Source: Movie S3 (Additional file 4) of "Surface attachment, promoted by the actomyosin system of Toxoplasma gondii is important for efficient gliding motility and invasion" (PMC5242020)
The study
The authors compare mutants of the actin-myosin system of the single-celled parasite Toxoplasma gondii, to work out what this system does when the parasite glides over surfaces and invades host cells. In the mutant filmed here, the gene for myosin light chain 1 (MLC1), thought to anchor myosin motors at the parasite's edge, is cut out by adding rapamycin.

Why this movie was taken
It is one of a set of time-lapse films of control and mutant parasites on a flat surface, used to track single parasites. A live mlc1 knockout parasite, outside host cells, is on a serum-coated glass-bottom dish. The grey signal is YFP (FITC channel), which is switched on when the gene is cut out, so it marks knockout parasites; it is not a marker of a particular structure. Single panel, widefield fluorescence, 20x objective, one frame per second, 150 frames; the printed clock (min:s) runs from 00:00 to 02:29. A scale bar is drawn, but its length is not given for the movie (10 µm in the related figure).

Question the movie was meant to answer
What does a parasite without MLC1 do on this surface over time: does its position, orientation or shape change, and if so, along what path and how steadily?

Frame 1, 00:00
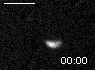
A single *Toxoplasma* tachyzoite lies outside any host cell, where it would normally glide to find and enter one. In the standard model, the short-tailed myosin MyoA sits in the narrow space between the plasma membrane and the inner membrane complex, held there by MLC1. It pulls on short actin filaments coupled to adhesins such as MIC2, so that adhesins gripping the serum-coated glass move rearward and the cell moves forward. The spiral of microtubules under the pellicle gives the cell its curved shape and is thought to shape the helical and circular paths of normal gliding.

This parasite expresses YFP, so it has excised *mlc1*. Leftover MLC1 protein can outlast the gene, and the frame cannot show how much remains. The film tests whether the cell can still move without this anchor, and whether any motion is directed, jerky or passive.

The cell still has the bowed, elongated form of a tachyzoite, about 5–6 µm long if the bar is 10 µm, so its cortical skeleton seems intact. One half is brighter, probably because it is thicker or better focused. YFP does not identify the apical end, so polarity is unknown, and one frame cannot show attachment or movement.

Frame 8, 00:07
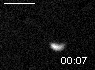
The parasite first rocks and slips unsteadily, then from about 00:05 starts to turn and creep forward together, so it is probably held loosely at first and gains some grip late in this interval. Between 00:01 and 00:02 it swings by roughly 40°. Both ends move in opposite directions, so it turns about its middle rather than on one anchored pole. From 00:04 to 00:05 it slips about 0.8 µm, mostly broadside (if the bar is 10 µm), and its outline shortens slightly, as if it tilted. It then swings back about 11° each second, advancing 0.3–0.4 µm per second, and ends at its starting angle.

Its net displacement is only about 1.6 µm. Gliding tachyzoites usually cover about 1–2 µm per second, along a path that follows the cell's long axis. Broadside slip is not what rearward pulling on gripped adhesins should produce, and Brownian motion or slight flow could account for it. The abrupt swing is harder to assign: flow could cause it, but a brief pull by remaining motors cannot be excluded. The last two seconds look more like weak forward gliding, but are too short to tell. The bowed shape persists, so turning explains most of the change in outline.

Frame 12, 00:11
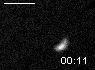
The parasite now keeps turning and advancing together, a pattern that fits slow circular gliding better than the earlier rocking did. From 00:07 to 00:11 its long axis rotates counterclockwise each second, roughly 45–50° in all. Its centre moves only about 1.6 µm, or 0.4 µm per second if the bar is 10 µm. The dimmer end leads and the brighter half follows around the cell's own curve, with hardly any broadside slip.

Tachyzoites lying on their side on coated glass glide in counterclockwise circles (PMC3906025), apical end first (PMC11631758), so the dimmer end is probably apical. Rearward pulling on gripped adhesins, guided by the bowed cortex, could produce this path. If so, some force transmission survives *mlc1* excision, through leftover MLC1, other motors or an MLC1-independent mechanism. Passive drift now looks a less likely explanation for the movement since 00:05, although a few seconds cannot exclude flow or Brownian turning. Continued circling in the same direction would strengthen the case for gliding.

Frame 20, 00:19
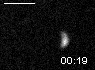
The parasite keeps circling the same way, then slows to a near standstill, as if intermittent gliding has given way to a pause while the cell stays attached. Between 00:11 and 00:14 its dimmer end leads along the cell's own curve, and its centre advances about 1.4 µm (if the bar is 10 µm), turning roughly 30° counterclockwise. Progress fades by 00:16. From then to 00:19 the centre hardly moves and the axis turns only slightly.

This continued turn in the same direction strengthens the case for circular gliding and for the dimmer end being apical. The stillness afterwards also argues against a freely drifting cell, which should keep jiggling, so adhesins probably hold it to the glass now. Stop-and-go gliding could mean that too few motors remain anchored to keep pulling, or that adhesions at the rear are slow to release. These frames cannot separate the two, and normal tachyzoites also pause.

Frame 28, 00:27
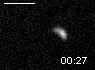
The parasite ends its pause and makes a fast circular glide, so whatever drives this cell comes in bursts. Until 00:24 it stays put with only slight wobble, still held on the glass. By 00:26 it has moved off, and by 00:27 its centre has advanced about 2.5 µm (if the bar is 10 µm). That is close to 1 µm per second, near the lower end of usual gliding speeds. The dimmer, tapered end leads through a counterclockwise turn of roughly 45–50°, and the rear follows around the same curve.

This third advance in the same direction, with the same end leading, makes flow or Brownian motion unlikely. It also supports the dimmer end being apical. Force is probably still reaching the adhesins through leftover MLC1, other motors or another route. A burst after a long hold could follow release of a sticking rear adhesion or a fresh round of motor engagement. The cell does not visibly stretch beforehand, so nothing shows that tension had built up against the rear.

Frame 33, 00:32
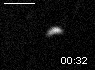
The parasite keeps gliding around the same curve but more slowly and unevenly, so the fast burst gives way to fluctuating drive rather than a smooth fade. Its centre moves 0.3–0.5 µm per second to 00:29 (if the bar is 10 µm), about 0.8 µm in the next second, then slows to about 0.2 µm in the last second to 00:32. The axis rotates another 50–55° counterclockwise, making a little over half a circle since 00:07. The dimmer end still leads, and the rear moves into the space the mid-body occupied, as expected if the cell slides along its own bowed shape.

The path curves tightly, with a radius of about 2.4 µm, but the cell moves along its long axis without measurable side slip, so pivoting around a fixed grip is not needed to explain it. The uneven speed could mean that the number of adhesins being pulled varies from second to second, or that attachment drag does. The cell neither stretches nor straightens, which gives no sign of a tethered rear. The repeated direction supports active, polarised movement after *mlc1* excision, but cannot show whether leftover MLC1 powers it.

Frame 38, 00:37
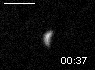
The parasite speeds up again and keeps circling, so the slow second before 00:32 was a lull within an ongoing run of gliding. Its centre advances about 3 µm in five seconds (if the bar is 10 µm), but unevenly. It moves at 0.8–1.0 µm per second to 00:34, slows to about 0.3 µm per second to 00:36 without stopping, then covers about 0.9 µm by 00:37. The same dimmer, tapered end leads, and the axis turns roughly another 60–65° counterclockwise, nearly three-quarters of a circle since 00:07.

The arc has a radius of about 3 µm and the rear follows the front around it, so sliding along the bowed cortex explains the motion. The force still acts in one polarity but reaches the glass unevenly. Probably either few motors engage at once, or adhesions grip and let go irregularly. Length and curvature stay about the same through the slow spell, so a stuck, stretched rear is not evident.

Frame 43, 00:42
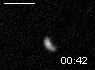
The parasite goes on circling in stop-and-go steps, so its drive keeps one direction but moves it forward only intermittently. From 00:37 to 00:39 it advances about 0.9 µm (if the bar is 10 µm). It then nearly halts until 00:41 and jumps about 1 µm by 00:42, turning roughly 20–25° in that second. The dimmer, tapered end still leads, and the rear moves into the space the mid-body held at 00:37, as in sliding along the bowed cortex. The axis turns roughly 45–50° counterclockwise overall, about 85% of a circle since 00:07.

This near-halt, like the long pause before 00:24, ends in an advance of about 1 µm within one second. Within a step, the cell reaches normal gliding speed, but the halts pull the average down to just under 0.5 µm per second. This suggests that force can still be made after *mlc1* excision but is poorly sustained, or that adhesions let go irregularly. Body length hardly changes through the halt and jump, so there is again no sign of a stretched, tethered rear.

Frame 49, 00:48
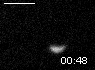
The parasite keeps circling the same way, and this time it glides without a halt. From 00:42 to 00:46 its centre advances about 0.5–0.75 µm every second (if the bar is 10 µm), then about 0.3–0.4 µm per second to 00:48. The tapered end still leads, and the axis turns roughly 60° counterclockwise, completing a full circle since 00:07. The path radius stays near 3 µm and the rear follows the front's arc, so the bowed cortex probably still sets the track.

Six seconds of unbroken advance show that force can be sustained at a moderate level, so jerky halts and jumps are not this cell's only mode, as my last note tended to suggest. Varying grip on the serum-coated glass could explain the switch between smooth and stepwise gliding, as could a changing number of engaged motors. A full turn with one polarity makes passive drift very unlikely, though it does not identify what supplies the force after *mlc1* excision.

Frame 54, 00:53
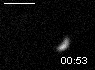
The parasite falls back into halt-and-jump gliding, so its steadier run did not last, but it restarts with the same polarity. It advances about 0.5 µm to 00:49 (if the bar is 10 µm), slows to a halt by 00:51, then speeds up over two seconds, by about 0.6 µm and then 1.2 µm. The tapered end leads through another 45–50° counterclockwise, carrying the turn since 00:07 to a little past a full circle.

This is at least the third halt or near-halt to end in an advance of about 1 µm. The final step is within the normal speed range, so the cell can still move fast for a second, but has not sustained it. Around the halt both ends shift by similar, small amounts and the cell does not lengthen, so a gripping rear is not evident. Slow adhesion release and intermittent motor engagement both remain possible, and the frames still do not show whether leftover MLC1 supplies the force.

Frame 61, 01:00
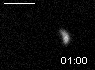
The parasite carries on into a second lap of circular gliding, so the force driving it has not visibly run down over the first minute. It creeps unevenly from 00:53 to 00:56, with its centre moving about 0.4 µm per second on average (if the bar is 10 µm). It covers roughly another 1.2 µm by 00:58, turning about 25°, then slows to about 0.25 µm per second by 01:00. The tapered end leads throughout, and the axis turns about 60° counterclockwise, near the average rate of the first lap.

This faster step follows a slow creep rather than a near-halt, which fits poorly with sudden release of a fully stuck rear. A changing number of engaged motors, or gradually changing grip on the glass, would explain it more simply. The rear swings in behind the front without clear stretching. Steady polarity suggests that motility is uneven rather than misdirected after *mlc1* excision, whatever supplies the force.

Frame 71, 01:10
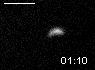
The parasite holds almost still for about five seconds, then resumes circular gliding with rising speed, so the slowing at 01:00 led into a long pause and not exhaustion of the drive. Its centre shifts only about 0.5 µm by 01:05 (if the bar is 10 µm). It then moves about 0.3–0.4 µm in the first second, 0.6 in the next, and 0.8–0.9 µm per second to 01:09, before easing to about 0.5 µm in the last second. The tapered end still leads, and the axis turns roughly 80° counterclockwise, mostly after 01:05, for about one and a half circles since 00:07.

The cell restarts along its own long axis, with the rear following the front's arc. It keeps about the same length and bow, so a stuck rear is still not evident. A rise spread over four seconds fits progressive motor engagement or loosening grip better than one sudden release. The force still peaks near normal gliding speed after a long hold, so intermittent drive remains likely after *mlc1* excision.

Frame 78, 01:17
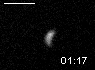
The parasite completes the burst that began after 01:05, and its drive then fades over several seconds into another near-halt. Its centre advances about 1.0 µm to 01:11 (if the bar is 10 µm), then about 0.7 µm per second to 01:13 and 0.2 µm per second to 01:15. It barely moves after that, and the body holds still to 01:17. The tapered end leads through roughly 60° counterclockwise, about one and two-thirds circles since 00:07.

This stepwise loss of speed fits motors disengaging progressively, or drag from new adhesions rising. A single adhesion catching would more likely stop the cell abruptly. Length and bow stay about the same throughout the decline, so nothing shows the cortex being pulled against a stuck point. Polarity still survives each stop after *mlc1* excision.

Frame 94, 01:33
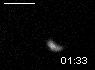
The parasite holds its grip through its longest pause so far, then resumes circular gliding after a false start, so its drive can recover even after about twelve seconds of near-standstill. Having stalled around 01:15, its centre moves no more than about 0.3 µm by 01:27 (if the bar is 10 µm). It then starts abruptly, advancing about 0.6 and 0.5 µm in two seconds, nearly halts again from 01:29 to 01:31, and sets off once more at about 0.75 and then 1.3 µm per second to 01:33. The tapered end leads again, turning roughly 75–80° counterclockwise, for nearly two circles since 00:07.

The abrupt first start could reflect an adhesion letting go or motors engaging together. The halt that follows shows that this first pull was not sustained. The cell does not visibly lengthen before either start, which gives no sign of a tethered rear. Polarity persists after *mlc1* excision, but sustained propulsion does not, although this one cell cannot show whether leftover MLC1 contributes.

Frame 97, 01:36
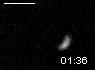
The parasite keeps accelerating and makes its fastest glide so far, so the run that set off after 01:31 has built up to the upper part of the normal gliding range. Its centre advances about 1.1–1.2 µm to 01:34 (if the bar is 10 µm), about 1.9 µm in the next second, then about 1 µm to 01:36. The tapered end leads through another 85° counterclockwise, a little over two circles since 00:07, and the rear follows along the bowed track.

The cell can still produce a strong glide, so the main limit after *mlc1* excision may be starting and sustaining movement, not peak speed. The rise over about four seconds fits motors engaging progressively, or adhesions loosening their grip. Body length stays about the same even at top speed, giving no sign of rear drag. The slower last second may mark the start of another decline, but one step cannot settle that.

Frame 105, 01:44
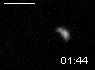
The parasite drops from its fast glide into a slow, uneven creep without fully stopping, then takes a larger step forward, so the drive weakens but does not switch off. Its centre advances about 0.3–0.5 µm per second to 01:39 (if the bar is 10 µm), about 0.7 µm in the next second, then slows to about 0.2 µm per second by 01:43, before moving about 0.9 µm in the last second. The slower step at 01:36 was therefore the start of a decline. The tapered end leads through roughly 80° counterclockwise, nearly two and a half circles since 00:07.

Even during the creep the rear follows the front around the arc, so force still reaches the glass with the same polarity. Fewer engaged motors or rising adhesion drag could explain the slow phase. The new step begins from movement, not a halt, and without obvious lengthening beforehand, which again gives no support to a stuck, stretched rear. After *mlc1* excision this cell appears to glide at widely varying speeds, with full pauses as only one extreme.

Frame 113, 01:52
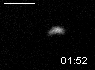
The parasite lets its brief step fade into another slow creep, so the rise at 01:44 did not build into a fast run like the one after 01:31. Its centre advances about 0.6 µm in the first second (if the bar is 10 µm), about 0.3 µm per second to 01:48, then only about 0.2–0.25 µm per second to 01:52. The tapered end leads through roughly 50–55° counterclockwise, about two and a half circles since 00:07.

The rear keeps sliding in along the front's arc, and body length and bow stay about the same, so the cortex still appears to guide a weak but polarised glide. Earlier declines often ended in a near-halt. Here the cell creeps for seven seconds without clearly stopping, as if a few motors keep pulling against a steady drag. Reduced force and stronger grip on the glass would look alike, and neither shows whether leftover MLC1 contributes.

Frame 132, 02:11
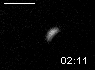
The parasite enters its most subdued stretch so far: the creep seen at 01:52 fades into near-halts, broken by only one modest step and a weak restart. Its centre shifts about 0.4 µm to 01:58 and then holds still, advances about 0.6 µm in the second before 02:01 (if the bar is 10 µm), nearly halts to 02:05, then creeps at 0.1–0.2 µm per second to 02:11. That is under 2 µm in 19 seconds. The tapered end still leads through roughly 40° counterclockwise, a little over two and a half circles since 00:07.

The earlier creep was therefore a slow decline into a stall, like previous bursts, not a stable slow mode. The cell keeps its length and bow, and still advances along its curve, so polarity and grip outlast the drive. Too few engaged motors, or adhesions that let go slowly, would explain this. Leftover MLC1 running down is possible, but the cell recovered from its pause after 01:15, so one quiet spell does not show permanent loss of propulsion.

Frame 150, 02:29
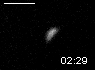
The parasite ends the film in its longest pause, held on the glass for about 18 seconds without completing another glide. Its centre shifts by only about 0.3 µm overall (if the bar is 10 µm), and its axis wobbles by a few degrees, too little to count as a new advance. The creep by 02:11 was therefore not the restart I took it for.

A loose cell should drift or tumble, so adhesion probably outlasts propulsion again. The cell remains elongated and does not visibly stretch, giving no sign of tension against a stuck rear. Too few engaged motors, or grip too strong for the remaining force, could hold it here. The film ends before showing whether it recovers.

Overall, this *mlc1*-excised parasite made a little over two and a half same-direction circles, with bursts reaching normal speed and its longest stop at the end. That supports active but poorly sustained gliding. In earlier work, excised parasites had no detectable MLC1 and only weak, cytosolic MyoA signal, yet many still left mainly circular trails (PMC3954763). Leftover MLC1, motors that do not need it or a non-motor mechanism could supply the force, and this single cell cannot distinguish them.

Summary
In the standard model, MLC1 holds MyoA beneath the plasma membrane. The motor pulls actin-coupled adhesins rearward, and the bowed, microtubule-supported cortex shapes the path. This *mlc1*-excised *Toxoplasma* tachyzoite first rocked and slipped unsteadily (00:00–00:05). It then circled counterclockwise with its tapered, probably apical, end leading.

The cell completed about one lap by 00:48 and two by 01:34, counted from 00:07. Near-halts and creeping separated bursts of about 1 µm per second (if the bar is 10 µm). After a roughly twelve-second pause it made a false start, nearly stopped, then accelerated to about 1.9 µm per second near 01:35. The drive then declined through uneven creeping (01:36–01:52), and the cell stayed almost still from about 02:11 to 02:29.

It appeared to remain attached and kept its polarity through each stop after circling began. Gliding was therefore active but poorly sustained. Leftover MLC1, other motors or an MLC1-independent mechanism could have supplied the force. MyoC is not an obvious substitute, because it shares MyoA's light chains (PMC4231161).

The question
For this parasite, the movie answers clearly. Position and orientation change, while the bowed, elongated shape largely persists. The cell follows a tight counterclockwise circle, just under 3 µm in radius, for a little over two and a half turns, always moving along its own long axis. Successive positions at 00:32, 00:53, 01:36 and 02:29 show this. Progress is unsteady: halts around 00:16–00:24, 01:00–01:05 and 01:15–01:27 contrast with fast gliding at 00:25–00:27 and 01:33–01:36, and the cell ends stalled.

The movie only partly shows what losing MLC1 does. It has one cell and no readout of remaining MLC1. A control parasite in the same set held about 1 µm per second for some 20 seconds at a stretch, with a median near 0.9 µm per second against 0.2 here, but it too slowed and paused. One cell of each cannot set the size of the defect. Speeds also depend on the assumed bar length. In earlier work, *mlc1* knockouts left mainly circular trails, at about 42% of the control rate (PMC3954763).

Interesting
1. The parasite nearly repeats its track: at matching orientations one lap apart its centre lies only about 0.4–0.8 µm away, as at 00:53 and 01:36, and the radius hardly changes. A stable cortical shape could explain this, or a deposited adhesin trail could guide it. The repeat is clear, its cause is not. Staining shed SAG1 and tracking over fresh and used trails would help.

2. Speed sometimes rises or falls over several seconds (01:05–01:09, 01:11–01:15, 01:31–01:35), yet other starts are abrupt (00:24–00:25, 01:27–01:28), all without visible stretching. Motor engagement, calcium signalling or adhesion turnover could be changing. The control parasite also slows gradually, so this need not come from MLC1 loss. Confidence in the pattern is moderate, in any mechanism low. Calcium imaging with traction-force microscopy could separate these.

3. The late stall comes when YFP is dimmer, but the signal falls steadily, by about a fifth over the whole film, with no step at the stall. Dimming is probably bleaching, so accumulated light damage could contribute, as could MLC1 depletion or ordinary pausing. The control and an *act1* knockout in the same set also end nearly still, which weakens a specific role for MLC1 loss. Confidence in any link is low. Reduced illumination, matched controls and tagged MLC1 measured in each cell would test it.

